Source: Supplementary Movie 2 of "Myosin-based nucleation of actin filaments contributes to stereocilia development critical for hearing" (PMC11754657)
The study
The authors study a mouse deafness mutation, jordan (p.D1647G), in the part of the MYO15A motor domain that contacts actin. They examine hearing, inner-ear hair cells and purified proteins, and ask what the motor domain does to actin.

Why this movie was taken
It is a cell-free test with purified proteins and no free ATP in solution. Actin monomers (1 µM; 20% rhodamine-labelled, 10% biotin-labelled) are placed on PEG-biotin-NeutrAvidin coated glass and imaged by TIRF microscopy, which shows fluorescence close to the glass. Contrast is inverted, so labelled actin is dark. All panels receive KMEI, the salt buffer that induces polymerization, at 0 s. Top: actin alone. Middle: plus 1 µM normal mouse motor domain, M15(wt). Bottom: plus 1 µM jordan mutant motor domain, M15(jd). The myosin is not labelled. Printed clock: 50 to 200 s after the start, 16 frames, about 10 s apart. The scale bar's length is not given for the movie; bars in the matching figure are 10 µm.

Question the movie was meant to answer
Without free ATP, does the normal or mutant motor domain change how actin assembles, compared with actin alone?

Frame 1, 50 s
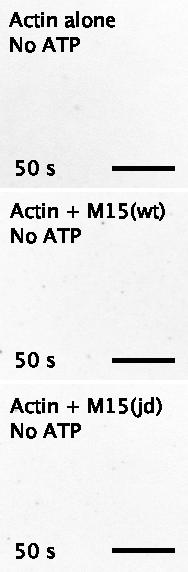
The system is purified actin deciding whether to become filaments. Salt makes monomers competent to assemble, but pairs and trios of subunits fall apart quickly, so nucleation is the slow step; once a stable nucleus forms, it elongates mainly from its barbed end. Biotinylated subunits let NeutrAvidin hold actin at the glass, where its rhodamine is detected. MYO15A normally travels to the tips of hair-cell stereocilia and is needed for them to lengthen, and the jordan substitution lies where its motor grips actin. Without free ATP, a myosin head cannot go through repeated ATPase cycles and would be expected to hold actin strongly. Heads of muscle myosin are known to promote monomer assembly under some conditions, so the test asks whether either MYO15A motor domain can stabilise nuclei without cycling.

At 50 s, all three reactions are still in an early, nucleation-limited phase: no actin has grown into a resolvable filament. Actin alone shows barely one faint punctum, while both motor-domain reactions hold a few. These could be short oligomers captured on the glass, but small aggregates would look the same, and the counts are too low to rank the conditions. Spots that elongate later would identify themselves as nuclei.

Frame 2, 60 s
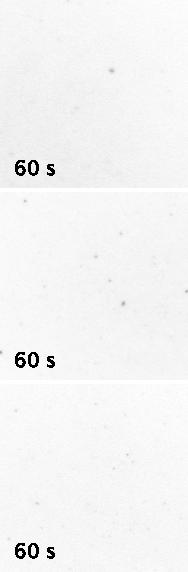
All three reactions are still nucleation-limited: actin continues to reach the glass as small assemblies, but none has lengthened into a filament. Actin alone gains one distinct punctum where none was visible at 50 s, so monomers can form or deliver a detectable assembly unaided, only rarely. With normal motor domain, about half a dozen distinct puncta are now present, some in new places. With jordan motor domain there are also several, but most are fainter, which probably means fewer labelled subunits in each.

At least a couple of puncta in each myosin reaction hold their 50 s positions, as expected for biotinylated actin caught by NeutrAvidin, while others are gone, so some contacts or assemblies are short-lived. The higher numbers fit motor domains stabilising actin oligomers, but myosin-linked clusters sticking to the glass would look alike. The removed titles also uncover extra area, so ranking normal against mutant remains premature.

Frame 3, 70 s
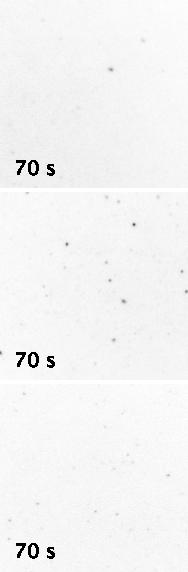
Actin is now accumulating at the glass faster with the normal motor domain than alone: about a dozen distinct puncta against one persistent punctum and one faint newcomer. With the jordan motor domain, new puncta also appear, but most stay fainter than those with normal protein, so its assemblies probably still hold fewer labelled subunits. Because all three reactions contain the same actin, this widening gap supports the motor domain raising the number of stable assemblies, though clusters sticking to the surface remain possible.

In the normal reaction, at least four puncta keep their 60 s positions and one clearly darkens in place, as expected if a captured nucleus is adding subunits. Others have vanished, so attachment or assembly is still partly reversible. No clear filament has emerged; in a similar ATP-free assay, actin alone elongated at only about 16 nm per second (PMC9299544), or 0.16 µm in 10 s. That is below the optical resolution limit, so real nuclei could still look like dots.

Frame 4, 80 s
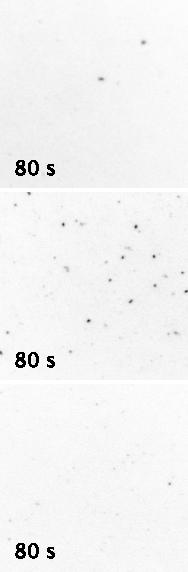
Actin with the normal motor domain is building up fastest, and some of it may now be assembling into very short filaments. About 20 assemblies are visible, many of them new. Several older ones keep their places, including some that are darker, consistent with captured nuclei adding subunits. One new assembly is a faint, bent streak, the first shape that looks more like a short, flexible polymer than a dot, although two neighbouring oligomers or one moving during exposure could look similar.

Actin alone still has just two clear assemblies. The 70 s newcomer stays and strengthens, while the other has shifted or been replaced, so surface capture is not fully stable there either.

Actin with the jordan motor domain gains little: one distinct punctum stands among faint spots, some unchanged in place and others gone. Normal protein is therefore pulling ahead of the mutant. That probably reflects weaker nucleus stabilisation by jordan, but poorer capture at the glass remains possible until filaments elongate.

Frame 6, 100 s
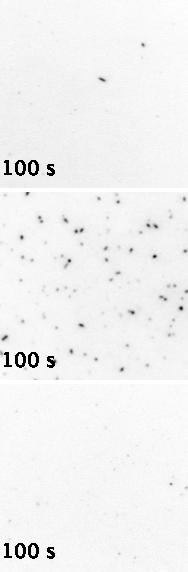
Actin with the normal motor domain is now gaining assemblies at an increasing rate, from about 20 at 80 s to more than 50. Several have become short rods, some at sites already occupied at 90 s, so at least part of this population is probably elongating filaments. One persistent, dense assembly stays round, so clusters or filaments tethered at one end remain possible.

Actin alone supplies a useful control: its central assembly lengthens steadily in place into a short, straight rod, which identifies it as a growing filament. It is about as long as the longest rods with normal motor domain. The growing gap therefore lies mainly in how many assemblies form or are captured, pointing to nucleation rather than faster elongation.

Actin with the jordan motor domain barely changes. Its distinct punctum persists without lengthening and only a few faint ones join it, so the mutant shows no comparable boost. With so few events, a difference from actin alone cannot be judged.

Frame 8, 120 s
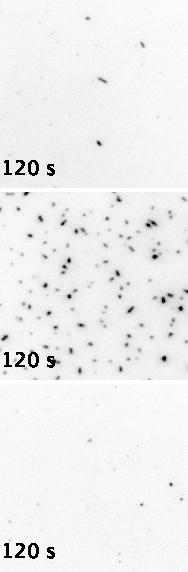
Actin with the normal motor domain keeps adding assemblies faster than older ones lengthen: the population rises from just over 50 to roughly 90, many now short rods. One rod swings to a new angle between 110 and 120 s while staying in place, as a stiff filament held at one point would, which strengthens the filament reading. A few faint spots become among the densest within 10 s, too abruptly for elongation alone, so filaments formed in solution are probably also being captured or drawn closer to the glass.

Actin alone shows the same arrival without myosin: a short rod appears at 110 s where nothing was visible, then changes angle, and another assembly follows. Its two older filaments lengthen modestly. Surface counts therefore combine nucleation with capture.

Actin with jordan motor domain now has about four clear puncta, two of them darkening in place and so probably adding subunits. That number resembles actin alone, with no resolvable rods, so any nucleation boost from the mutant is at most slight so far.

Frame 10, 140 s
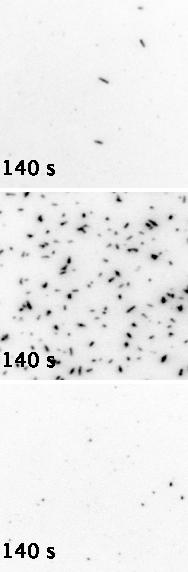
Actin with the normal motor domain is still gaining filaments, from roughly 90 assemblies to about 120, although overlap makes counting less certain. More are now rods, and one dense, rounded assembly becomes elongated in place, so at least some compact spots were probably filaments foreshortened by tilt or too short to resolve. Others meet in a Y or a clump; chance overlap is the simplest explanation, since a single motor domain would not be expected to crosslink or branch filaments.

Actin alone stays at four clear assemblies: one leaves the glass while another arrives. Its lowest filament lengthens while swinging through a large angle, as if tethered at one point. Its rods remain at least as long as most with normal motor domain, so extra nucleation still explains the gap better than faster elongation.

Actin with jordan motor domain gains a few faint puncta, about seven in all, and its densest one may be slightly elongated. That one has held its place since 80 s, as long as the central filament of actin alone, which is now about three times as long. Late nucleation therefore cannot explain its small size; slow growth probably can, unless it tilts away from the glass.

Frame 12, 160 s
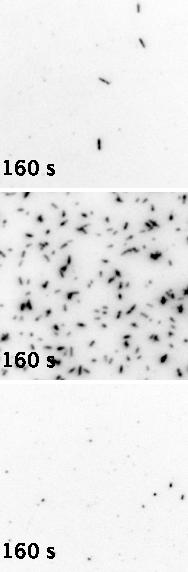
Actin with the normal motor domain is shifting from mostly gaining filaments to gaining and lengthening them together. Most established sites persist, several rods extend, and neighbours that were separate at 140 s now touch in bent or L-shaped groups. New filaments still arrive, one as a dense, full-length rod within 10 s, so it was probably captured after growing in solution. Arrivals on empty glass have fallen to roughly half their 120 s peak. Filaments cover less than a fifth of the surface, so crowding alone does not account for this; falling monomer supply is a possible cause, but surface counts cannot separate slower nucleation from slower capture.

Actin alone keeps the same four filaments. The uppermost turns upright and lengthens, while the lowest swings through nearly a right angle and abruptly becomes about twice as dense along its length. It had matched its neighbours until then, so a second filament lying alongside fits better than elongation or settling closer to the glass.

Actin with jordan motor domain is assembling, but slowly: one punctum appears and stays, another darkens steadily, and one becomes slightly elongated. Its roughly eight assemblies are shorter than the four filaments of actin alone, and such small numbers in one field show no reliable boost. The mutant does not block assembly, but falls far short of normal.

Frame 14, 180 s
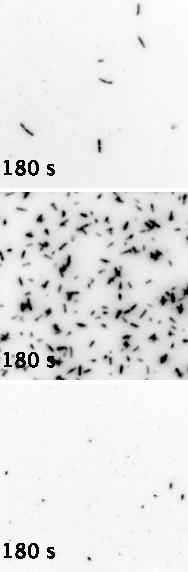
Actin with the normal motor domain is now mostly enlarging and keeping filaments it already has. Most sites persist, many rods lengthen or darken, and neighbours merge into denser clumps. Some filaments stay mobile: one rod swings from nearly horizontal to steeply tilted, then holds that angle. New ones still arrive, but overlap prevents a reliable count.

Actin alone rises from four to six filaments. One reaches the glass by 170 s already longer and more curved than its neighbours, so it most likely grew in solution before capture; it is also denser along its length, so it may be two overlapping filaments. The central filament lengthens and bends, as a flexible polymer would. These filaments match or exceed most individual rods with normal motor domain, so abundance remains the main difference.

Actin with jordan motor domain gains no clear new assemblies, but three or four old ones darken or become short rods, supporting slow filament growth. The shorter lengths persist even in assemblies that have been on the glass for a minute or more, which favours slower elongation over late nucleation.

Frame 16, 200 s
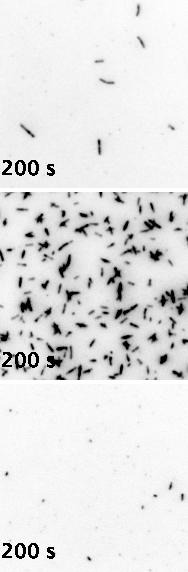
By 200 s, actin with the normal motor domain has become a crowded filament population that is still growing and still recruiting, though more slowly than at its 120 s peak. Most sites persist and many rods lengthen modestly, while new rods appear within single 10 s intervals. Two separate, stacked assemblies abruptly become one long, dense body between 190 and 200 s, too fast for elongation alone, so another filament probably landed across or beside them.

Actin alone gains a seventh filament, which settles from a faint smudge into a short rod that changes angle. Its smallest established rod clearly lengthens.

Actin with jordan motor domain gains one punctum, now about nine assemblies. Two have grown into rods about 1 µm long, if the bar is 10 µm, at roughly 7 to 9 nm per second since 150 s, whereas most filaments of actin alone have lengthened at 13 to 20 nm per second. Polymerization is not blocked, but it stays far below normal.

Without free ATP, normal motor domain therefore greatly increases surface filaments, most simply by stabilising nuclei, and jordan largely loses this effect, plausibly through an altered actin contact. Enhanced capture is not excluded. Slower elongation with the mutant is likely, though only two rods could be measured.

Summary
Actin assembly is limited by nucleation: small oligomers fall apart easily, whereas stable nuclei elongate. NeutrAvidin holds biotinylated actin at the glass, so the movie reports assembly plus capture. At 50 s, all three reactions hold only a few faint puncta or fewer. By 70 s, actin with normal motor domain has about a dozen distinct assemblies. These rise to about 50 at 100 s and to roughly 90 at 120 s, many now short rods. Arrivals peak near 120 s and then fall by more than crowding explains, while from 160 to 200 s rods lengthen and merge into clumps. Actin alone makes few filaments, four at 120 s and seven at 200 s, but they elongate clearly, swing about single attachment points and sometimes bend. Actin with jordan motor domain reaches about nine small assemblies, only a few becoming short rods. Normal motor domain probably stabilises nuclei by binding actin without ATPase cycling; the mutation largely removes that effect.

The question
The movie partly answers the question. Without free ATP, normal motor domain greatly increases surface actin filaments over actin alone: the gap opens by 70 s, is large at 120 s and overwhelming at 200 s. Jordan shows no comparable boost; its final count, about nine against seven, is too close to separate from actin alone. Actin-alone rods match or exceed most individual rods with normal protein, so faster elongation does not explain the abundance. Stimulated nucleation is the simplest reading. In the paper's companion movie with ATP, normal protein gives only about ten filaments by 200 s, which supports a nucleotide-dependent effect. Other work likewise found that nucleotide-free motor domain raises filament density while slowing elongation, and reports that jordan suppresses assembly (PMC9299544). This movie cannot exclude enhanced capture, reveal where myosin binds, or show reproducibility from one field per condition.

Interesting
Jordan filaments probably elongate slowly. Its densest assembly reaches the glass by 80 s, as early as the central filament of actin alone, yet at 200 s is only about 1 µm long against about 2.4 µm. Late nucleation cannot explain that one. Its two measurable rods grow at 7 to 9 nm per second, against 13 to 20 for most filaments of actin alone, close to the published 7.5 and 16 (PMC9299544, where normal motor domain slows elongation equally). Confidence is moderate with so few rods, and tilt could hide some length; measure elongation from preformed seeds across mutant concentrations.

Filaments with normal motor domain increasingly form clumps and bent or Y-shaped groups from 140 s. Crowding probably explains most, but residual myosin aggregates could crosslink filaments or nucleate several together. One filament of actin alone abruptly doubles in density at 160 s, so pairing probably occurs without myosin too. Confidence is low; compare grouping with randomised positions, remove aggregates by ultracentrifugation, and image labelled myosin with actin in two colours.

Some rods with normal protein appear at full length within 10 s, so surface counts mix nucleation with arrivals from solution. Actin alone also shows such arrivals, so myosin is not required. Confidence is fairly high for capture, but low for myosin changing its rate. Use pyrene-actin assembly in bulk to test nucleation without a surface, and add preformed filaments with each motor domain to measure capture.

